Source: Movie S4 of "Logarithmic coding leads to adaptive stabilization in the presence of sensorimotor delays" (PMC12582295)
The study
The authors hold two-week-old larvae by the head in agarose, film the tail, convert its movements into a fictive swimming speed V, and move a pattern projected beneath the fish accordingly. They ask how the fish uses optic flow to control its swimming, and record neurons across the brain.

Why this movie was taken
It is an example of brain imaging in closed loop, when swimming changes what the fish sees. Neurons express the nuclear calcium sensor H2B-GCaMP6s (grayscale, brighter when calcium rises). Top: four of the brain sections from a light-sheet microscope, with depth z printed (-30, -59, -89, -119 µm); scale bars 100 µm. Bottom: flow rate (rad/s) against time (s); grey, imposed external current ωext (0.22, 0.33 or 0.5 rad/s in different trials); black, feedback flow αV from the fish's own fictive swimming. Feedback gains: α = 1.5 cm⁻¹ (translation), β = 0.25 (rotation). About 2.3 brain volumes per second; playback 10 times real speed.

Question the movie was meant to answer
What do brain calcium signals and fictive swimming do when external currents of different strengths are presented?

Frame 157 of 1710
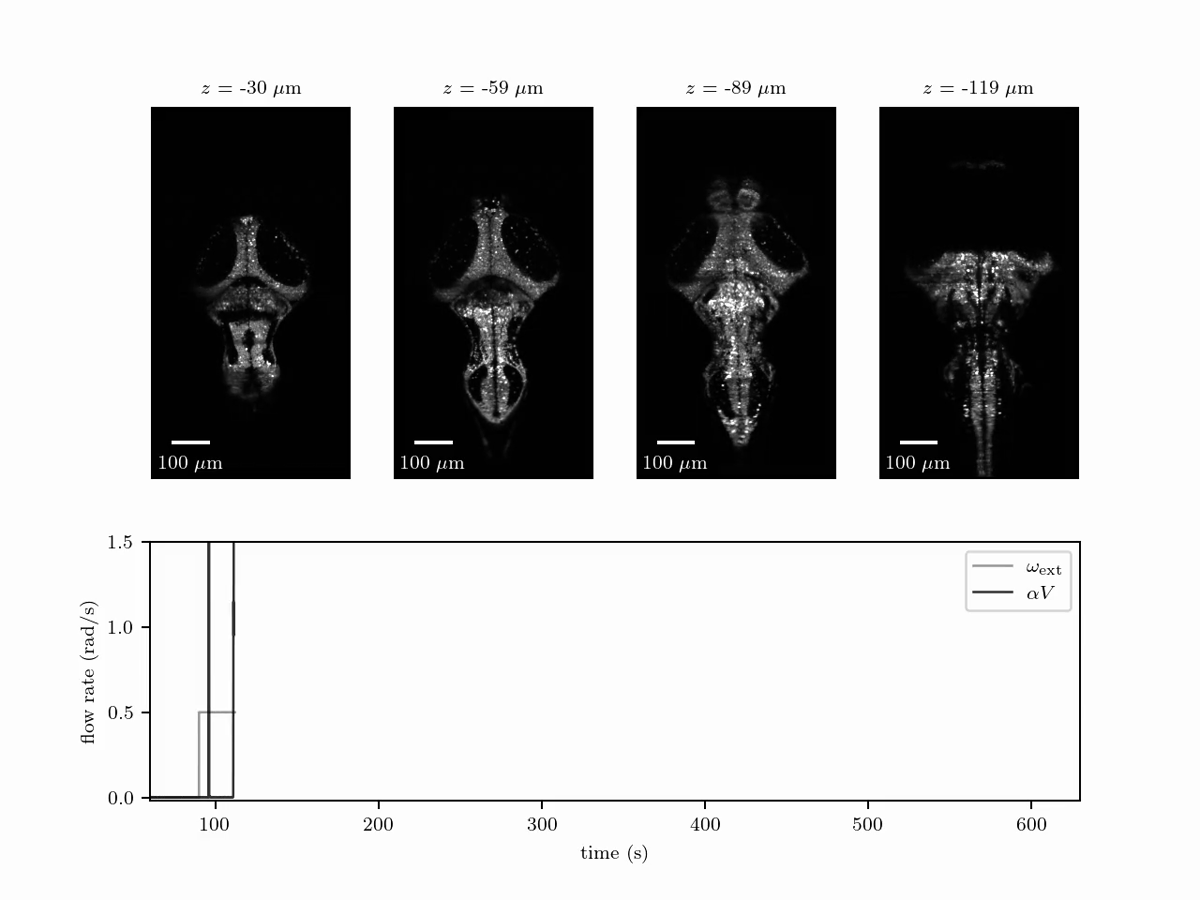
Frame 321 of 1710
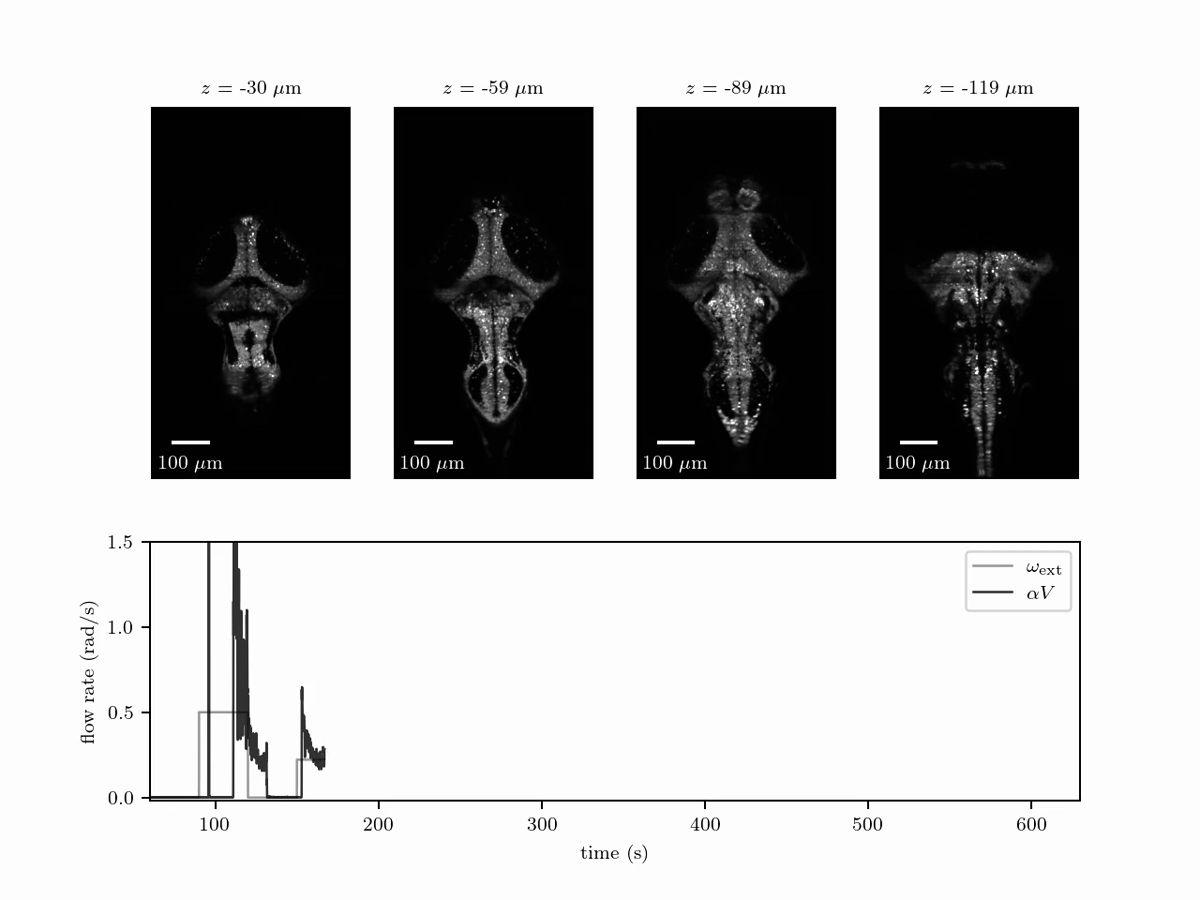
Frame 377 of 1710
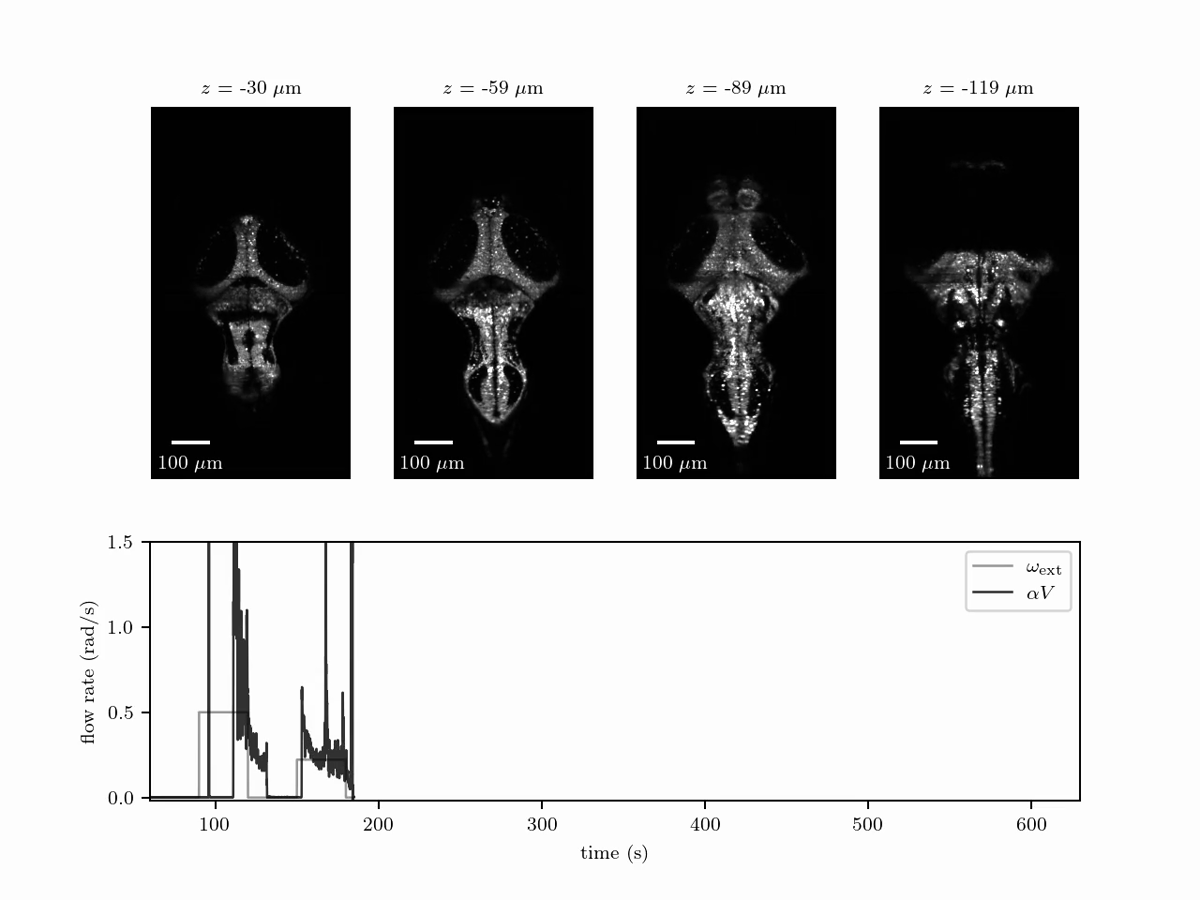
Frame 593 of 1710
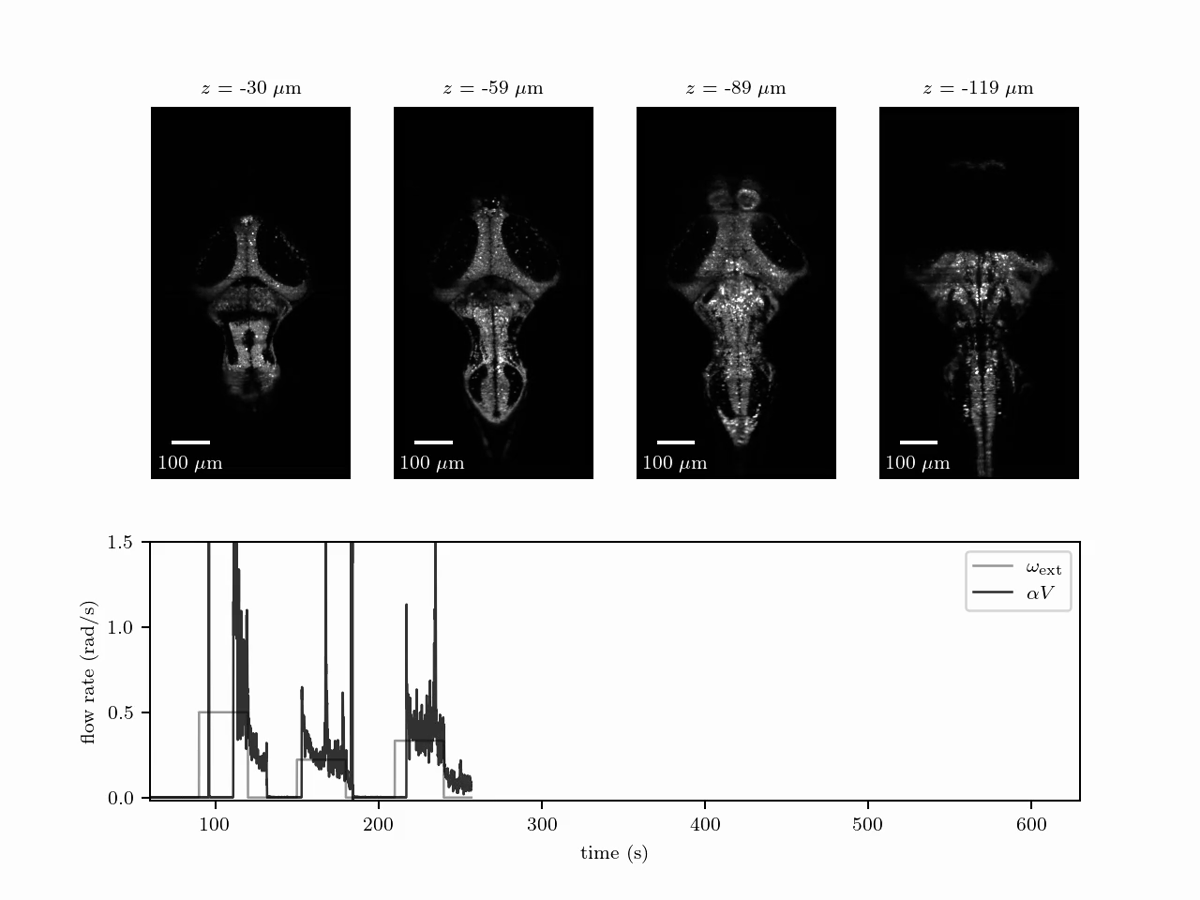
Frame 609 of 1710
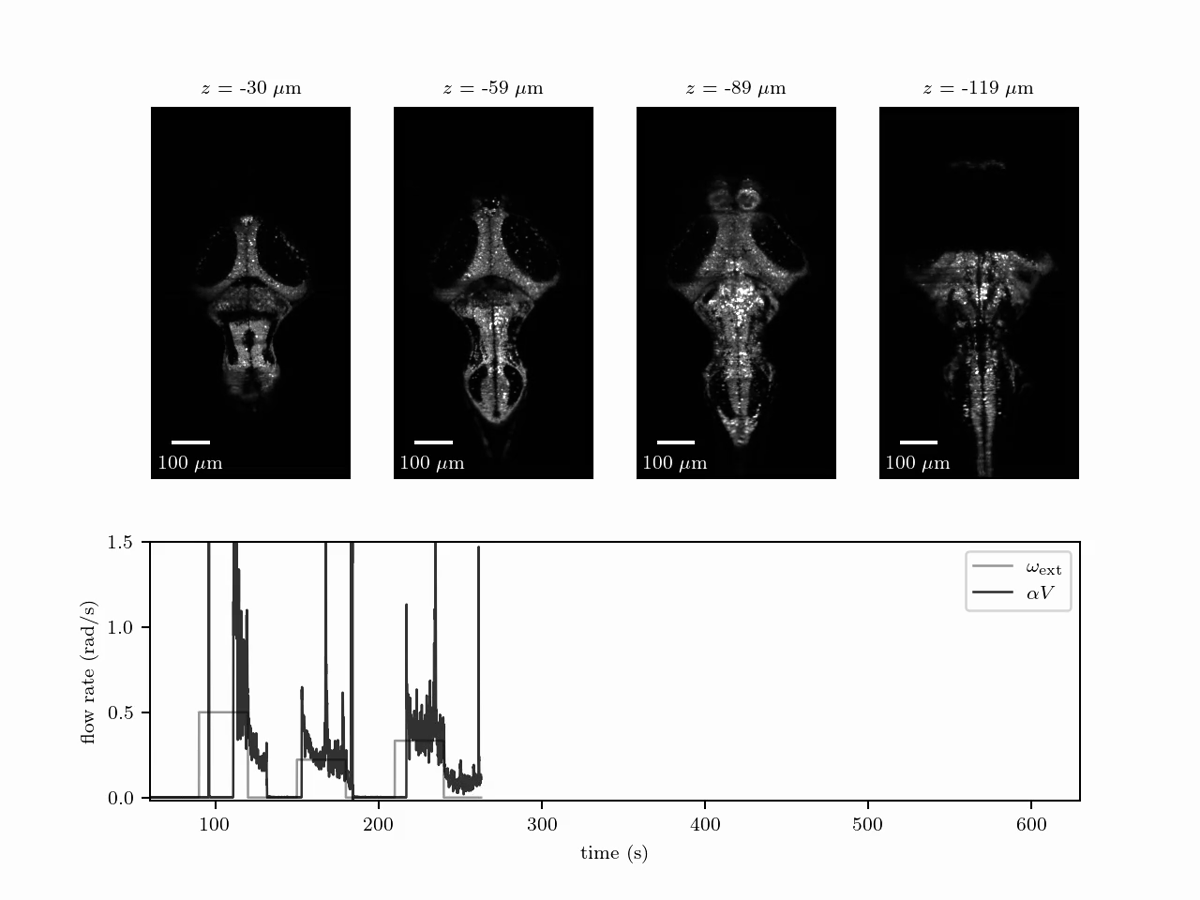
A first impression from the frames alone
Bilateral bursts are followed by immobility, whereas one-sided bursts leave slow swimming running. Frames: the bursts at 96 and 184 s brighten caudal columns on both sides and are followed by about 15 s and over 30 s without swimming, the first despite uncancelled 0.5 rad/s drift. Bursts with mainly one-sided hindbrain activity (261, 303, 378 and 436 s) also go to or near the plot limit, but αV returns to slow cruising. Inference: there may be two classes of vigorous movement, and only the bilateral, struggle- or escape-like class resets or suppresses the locomotor drive. With two bilateral cases, and the first starting from rest, this is suggestive only.

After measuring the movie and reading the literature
Two violent bursts share their own hindbrain cells
In one tiny fish, 2 of 12 violent swim bursts lit a shared set of cells on both sides of the hindbrain that stayed nearly silent in the other ten, and stillness followed both, but whether these cells stop the swimming is untested.

What could not be tested comes first. The movie shows neither tail nor heading, the speed trace is clipped, there is one fish, and nothing was manipulated. Whether any burst causes rest is therefore untested.

The first reader saw that bursts at 96 and 184 s light both sides of the caudal hindbrain and are followed by stillness, while others light one side and swimming resumes. As an observation this is partly right. The weaker side reaches 0.88 and 0.81 of the stronger at 96 and 184 s, and 0.10 to 0.43 at 261, 303, 378 and 436 s. Stillness follows for about 12-15 and 31 s. But of the four most symmetric bursts among twelve, two (111 and 234 s) are followed by swimming, so symmetry does not predict stopping.

A better marker is which cells fire. Forty-five spots on both sides brighten at 2 of 12 bursts and hardly at the other ten. Silence elsewhere is part of the selection, so two checks matter: six other burst pairs give 0 to 3 spots, and cells chosen from one event alone respond at the other (+63 and +34 grey levels). Brain shift is at most 0.15 pixel. Two results narrow this. The large symmetric pair in the deepest section also responds weakly to several other bursts. And the whole map at 184 s resembles the left-leaning bursts (up to 0.58) at least as much as it resembles 96 s (0.48). The events thus add a shared set of cells to a more ordinary pattern; graded recruitment by burst size is not excluded.

The other bursts mostly form right-sided (0.65-0.67) and left-leaning (0.47-0.74) groups. They are probably turns, by comparison with Fig. S4B. The two special events are probably struggles, by comparison with the thrash-then-stop traces of Fig. S3A-B, which the supplement calls 'struggling and giving up'.

Suppression of swimming is weakly supported. The 96 s burst interrupts a rest already at least 33 s old; at 184 s the current was already off, and ordinary pauses of 10 to 19 s occur without such a burst. Swim-off cells reach similar levels in both kinds of rest. In favour, swimming ends with the 184 s burst, and the next current is answered after about 7 s rather than about 2 s.

Movies S1-S3 carry no brain data. Struggle followed by passivity is known in zebrafish (PMC12265949), and passive fish need more motion to restart (PMC12889612). What remains new is small: one fish, 2 of 12 bursts, a shared bilateral cell set not described in the parts of the paper read. A decisive test would film tail and brain over many events with unclipped speed, matched for size and prior state.

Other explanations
1. Symmetry itself decides stopping: unlikely (10%); 2 of the 4 most symmetric bursts (111, 234 s) are followed by swimming.
2. Graded recruitment by burst size or duration, not a class: open (about 40%). For: 184 s has the largest hindbrain rise, its map overlaps the left-leaning bursts, and the large pair responds weakly to others. Against: the caudal cell and most shared blobs are near baseline at 303 and 540 s, which are strong events. Peaks cannot be matched because of clipping.
3. Rest after 184 s is the ordinary current-off pause, and after 96 s a return to prior rest: about 50%, compatible with either burst reading. Swim-off cells are at 109-119 grey levels in these rests against 115 and 121 in ordinary rests; cells raised only in the post-184 rest (28 blobs) are no more numerous than those raised only in the 132 s rest (43 blobs).
4. Early-session acclimatisation: not excluded; both events lie in the first 125 s, and later swimming is nearly continuous.
5. Motion or focus artefact: unlikely (3%); shifts of 0.15 px or less, multi-second decay in discrete nuclei.

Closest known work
Nearest, opened: PMC12265949 (passages): zebrafish in virtual reality; futile swims bring struggle-like high-amplitude swims, then passivity for tens of seconds through norepinephrine, astroglia and L-MO. Same: struggle then rest. Differs: open loop, zebrafish; no symmetry or burst-specific cell set in the passages read. Left as new: in one Danionella, a bilateral cell set shared by 2 of 12 closed-loop bursts.
PMC12889612 (passages): passive zebrafish need more visual motion to restart; like the late responses here, but induced by open loop.
PMC13104814 (passages): 'struggle then pause' pattern in zebrafish hypoxia work.
PMC13736696 (passages): Danionella collective escape, visual cells; a different question.
PMC3752323 and PMC3674334 (search results only, not opened): zebrafish hindbrain cells in turning and laterally selective activity; leads for the one-sided class.

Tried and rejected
Symmetry as predictor of rest: rejected, 111 and 234.5 s break it. A signal peculiar to post-burst rest: 28 blobs against 43 in the control rest, though 18 of the candidates' blobs also met the looser post-96 s rule; not convincing. Two wholly separate burst patterns: rejected, the 184 s map overlaps left-leaning bursts (0.48-0.58). Motion artefact: rejected. Trace 'bursts' after 560 s mostly come from the legend box; only 577 s, visible by eye, kept. The 288 s event showed no hindbrain rise and was left out, so the count is 12 bursts with it excluded. Mauthner identity of the large pair: not claimed, no marker.

